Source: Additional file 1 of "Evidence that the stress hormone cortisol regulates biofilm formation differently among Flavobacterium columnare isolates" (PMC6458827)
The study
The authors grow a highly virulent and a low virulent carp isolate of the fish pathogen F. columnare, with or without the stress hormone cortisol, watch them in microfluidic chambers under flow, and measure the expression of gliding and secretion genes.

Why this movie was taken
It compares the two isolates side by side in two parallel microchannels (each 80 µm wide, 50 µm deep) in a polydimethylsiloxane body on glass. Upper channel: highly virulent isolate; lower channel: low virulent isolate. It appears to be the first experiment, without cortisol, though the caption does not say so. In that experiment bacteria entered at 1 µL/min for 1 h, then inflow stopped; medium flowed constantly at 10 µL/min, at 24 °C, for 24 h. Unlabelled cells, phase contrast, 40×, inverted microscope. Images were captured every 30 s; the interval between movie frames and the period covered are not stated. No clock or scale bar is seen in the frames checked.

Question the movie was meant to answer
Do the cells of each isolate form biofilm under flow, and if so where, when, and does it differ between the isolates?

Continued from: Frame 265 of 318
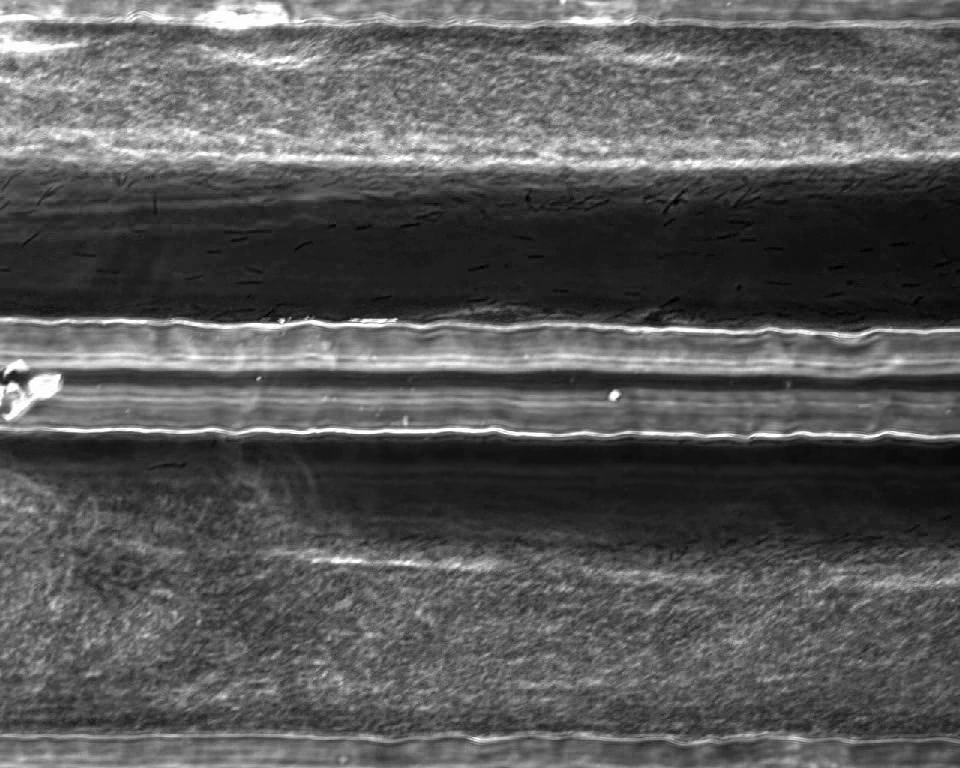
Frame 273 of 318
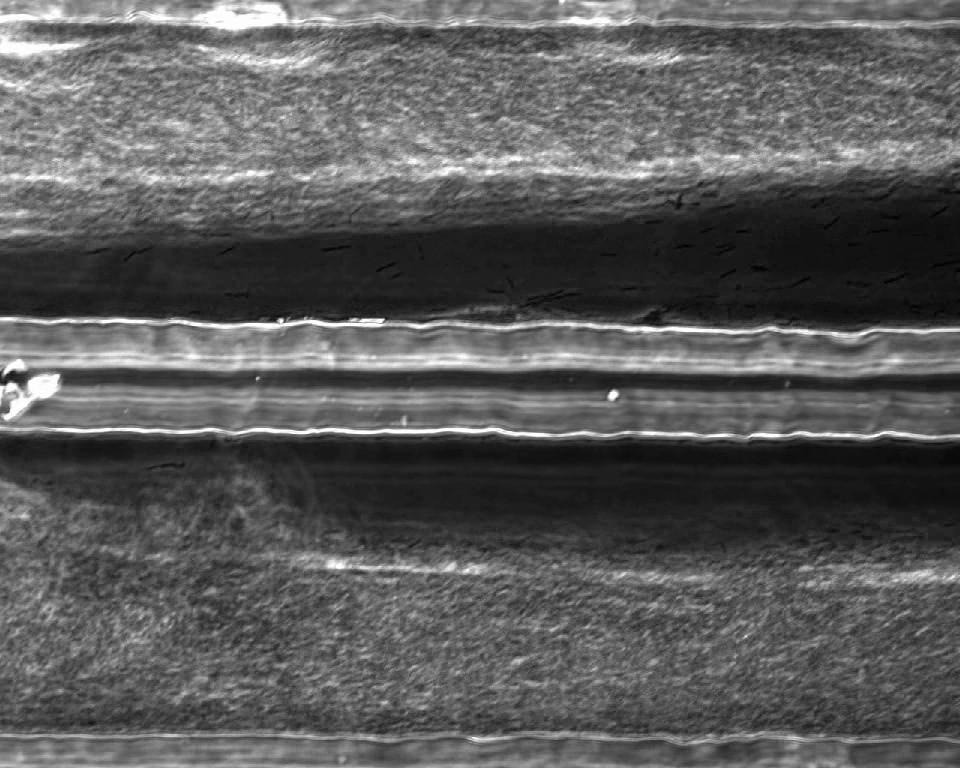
The highly virulent isolate's biofilm has gained ground in one jump, far too abruptly for division. Between two adjacent frames, at the end where the blurred strands appeared, a layer suddenly extends its outer edge to about 80% of the channel, tapering to almost no gain at the far end. A soft sheet of cells and matrix has probably slid in from outside the view or peeled from the mass and swung over the floor.

The strands had first blurred into a hazy fringe, which thickened until it reached about 60% of the width in front of a dense rim at about half. They may therefore have been the loose leading edge of the same material, though the sheet's origin is out of view. Afterwards the sheet holds: its streaky texture becomes granular, its outer edge draws back to about 75%, and the older bright rim shifts outward, suggesting that the sheet is compacting and joining the mass. Floor rods beneath it are hidden; those in the remaining gap still change places.

The low virulent isolate's flank retreats only slightly, continuing its loss slowly while its shoulder stays put.

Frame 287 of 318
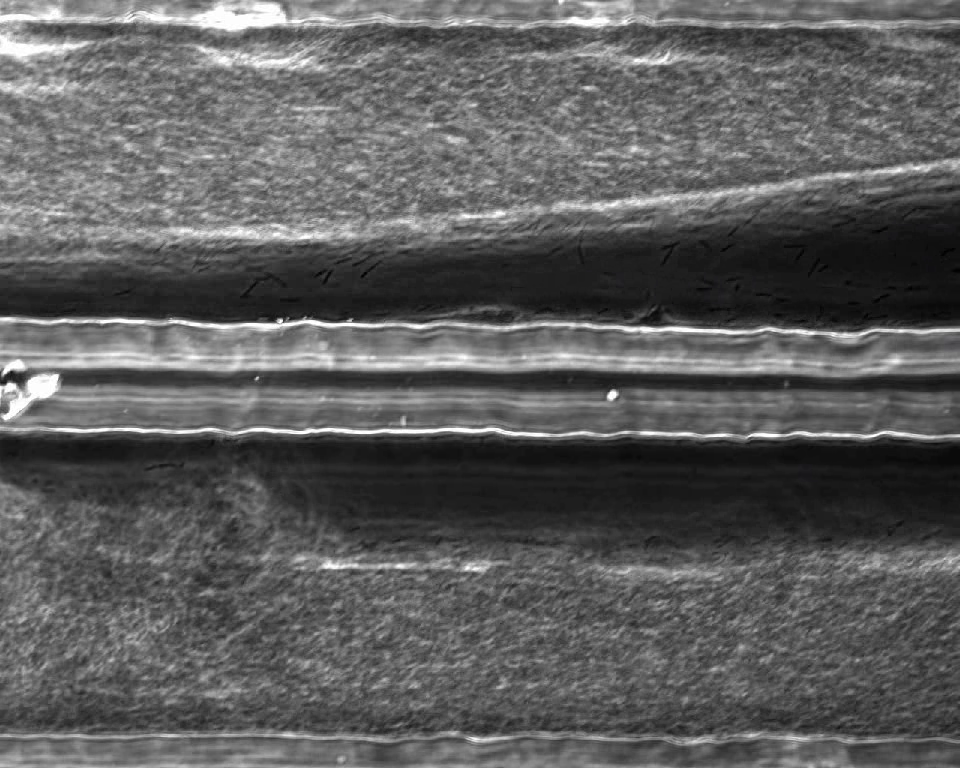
The highly virulent isolate's biofilm is consolidating the ground its sheet covered, and it slips outward twice more. Early on, in one step, blurred material pushes the edge past 80% of the channel at the wide end, then draws back to about 75% in the next frames as the old bright rim is lost into granular biofilm. Just before the end a second slip carries the edge to nearly 90%, and it partly settles back to 80–85% within a frame. Both steps are too quick for division, so a soft layer is probably being stretched or pushed out by flow and recoiling, as an elastic material would. Between them a new rim behind the fringe moves from about 60% to 70%, so cells seem to pack down behind each advance, much as the first sheet did. The far end gains much less, so the biofilm now tapers along the view.

Rods in the remaining gap still change places and finally crowd at the fringe, either recruits or cells leaving it.

The low virulent isolate's flank and shoulder now barely move, so its retreat has paused.

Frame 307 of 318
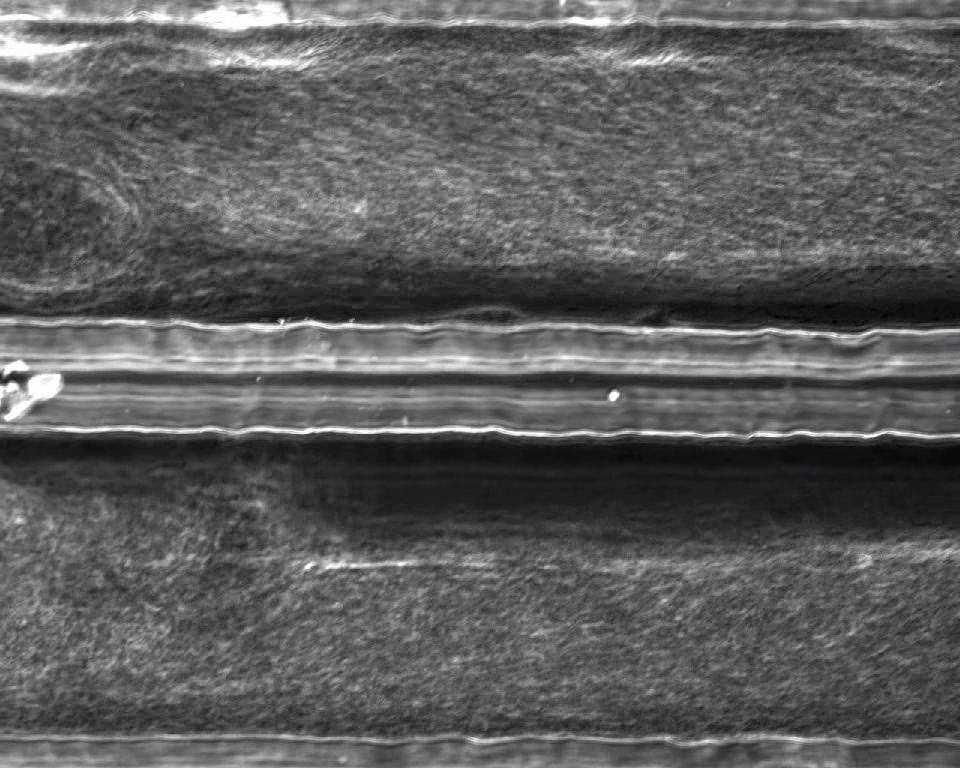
The highly virulent isolate's biofilm now nearly spans its channel. At the wide end, blurred material bridges the last gap and reaches the inner wall. The far end, which had lagged, goes from about half to over 75% of the width. It begins with a slip seen along the whole view, then keeps moving for about eight to ten frames before it slows. That is roughly ten times faster than the earlier steady thickening, so division alone is unlikely; soft biofilm has probably been sheared or pushed along the channel, and the taper I described is largely gone.

In the second half of the interval, a rounded, darker lobe with curved streaks around it emerges at the wide end and enlarges along the channel. Cells and matrix are probably being folded or pushed in from outside the view. The floor rods are mostly covered, and few remain distinct in the narrow gap.

The low virulent isolate's edge has begun to advance again, by about 2–3% of the width from mid-view to the far end, a pace compatible with ordinary growth. Its wide end still stops near its old limit. Narrowing alone therefore sets no common limit near 85%; biofilm cohesion or supply from outside the view may matter too. Whether the highly virulent isolate blocks the channel's full depth cannot be seen.

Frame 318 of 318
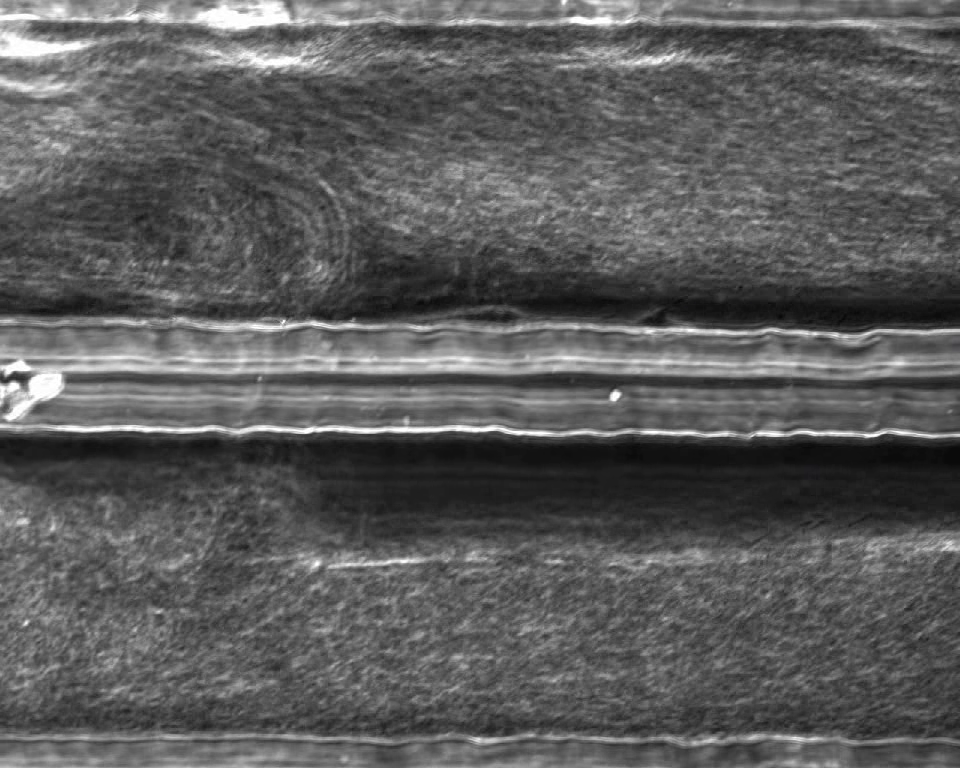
The highly virulent isolate's biofilm is now being displaced as a cohesive, deformable mass. The rounded lobe advances by about 55 µm along the channel, some 5 µm per frame, keeping its curved front, while the brighter biofilm ahead shifts the same way and material at the outer wall stays put. The curved streaks tighten into a whorl, suggesting that rods and matrix bend around the front and roll up behind it. Flow or growing biofilm outside the view probably pushes the softer interior past an anchored wall layer; division alone would hardly move a front so coherently. Farther along, the dense edge stays near 80% of the width and its fringe creeps to nearly 90%, leaving a thin dark gap.

The low virulent isolate creeps outward by another 2–3% of the width from mid-view to the far end, with a few rods distinct along its far edge.

Both isolates have thus built biofilm under flow, mainly from their outer walls. The low virulent isolate spread early, lost ground in steps and is slowly regaining it; the highly virulent isolate started smaller, thickened throughout and finished covering more after its soft layers moved. Uneven seeding and incoming material still limit that comparison.

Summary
*F. columnare* biofilm grows when attached rods divide, capture neighbours and cohere, probably in secreted matrix, faster than flow removes them. Times are frame numbers because the frame interval is unknown.

At frame 1 both isolates already had dense masses along their outer walls, about a fifth of the channel for the highly virulent isolate and half for the low virulent one. Lone floor rods changed place continually and built little.

The low virulent isolate advanced first, as a wedge filling about 85% of the width at one end by frame 85. It then stalled there, and its mid-view flank slipped back in steps (around frames 235 and 261), while its thinner far end kept gaining. From about frame 287 it crept outward again.

The highly virulent isolate thickened throughout, reaching about 48% by frame 263. It added roughly 0.3–0.4% of its own thickness per frame, so its edge sped up as it thickened, as expected if cells divide through much of the layer. Between frames 252 and 253 most of its lone floor rods vanished while the wall mass held. Soft layers then extended it abruptly, to about 80% locally at frame 270, and in further slips around frames 278, 286 and 289–297. By frame 318 it nearly spanned the channel, with a rounded lobe pushing along inside it.

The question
The movie answers this partly. Both isolates form biofilm under flow, mainly outward from the outer walls; neither builds a comparable mass from the inner wall or open floor (frames 1–265). The order differs: the low virulent isolate covers more of the view until about frame 273, and the highly virulent isolate overtakes it in mid-view by frame 287, through bulk movement rather than steady growth alone, and finishes with more coverage.

Onset is not shown, since both masses exist at frame 1, and clock times are unknown. Unequal starting masses, material probably entering from outside the view, one channel per isolate and unmeasured depth prevent attributing the difference to virulence.

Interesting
1. Both biofilms move in bulk. The highly virulent one moves as soft sheets that slip, partly recoil and finally roll as a lobe (frames 265–318); the low virulent one yields in smaller steps (frames 235 and 261). This suggests a cohesive, deformable material, in the highly virulent isolate above a firmer wall layer. I am confident of bulk movement, less so of its cause. Embedded beads, confocal stacks and stepped flow rates would separate sliding from growth.

2. The low virulent biofilm stalls near 85% at its wide end, yet the other isolate passes the same width. This could mean weaker cohesion, or a different local flow or supply. Confidence is low. Equal seeding, swapped channels, pressure measurements and matrix-degrading enzymes would test it.

3. A single disturbance removes more than half of the highly virulent isolate's floor rods between adjacent frames (252–253), leaving mostly rods aligned with the channel, but spares the wall mass and the mid-floor row anchored to a fixed clump. Stable attachment may need crowded or sheltered sites. The loss is clear, as focus did not change; a flow surge is a guess. Logged pressure, imaging several times per second, gliding-defective mutants and patterned obstacles would separate shear loss from gliding away.

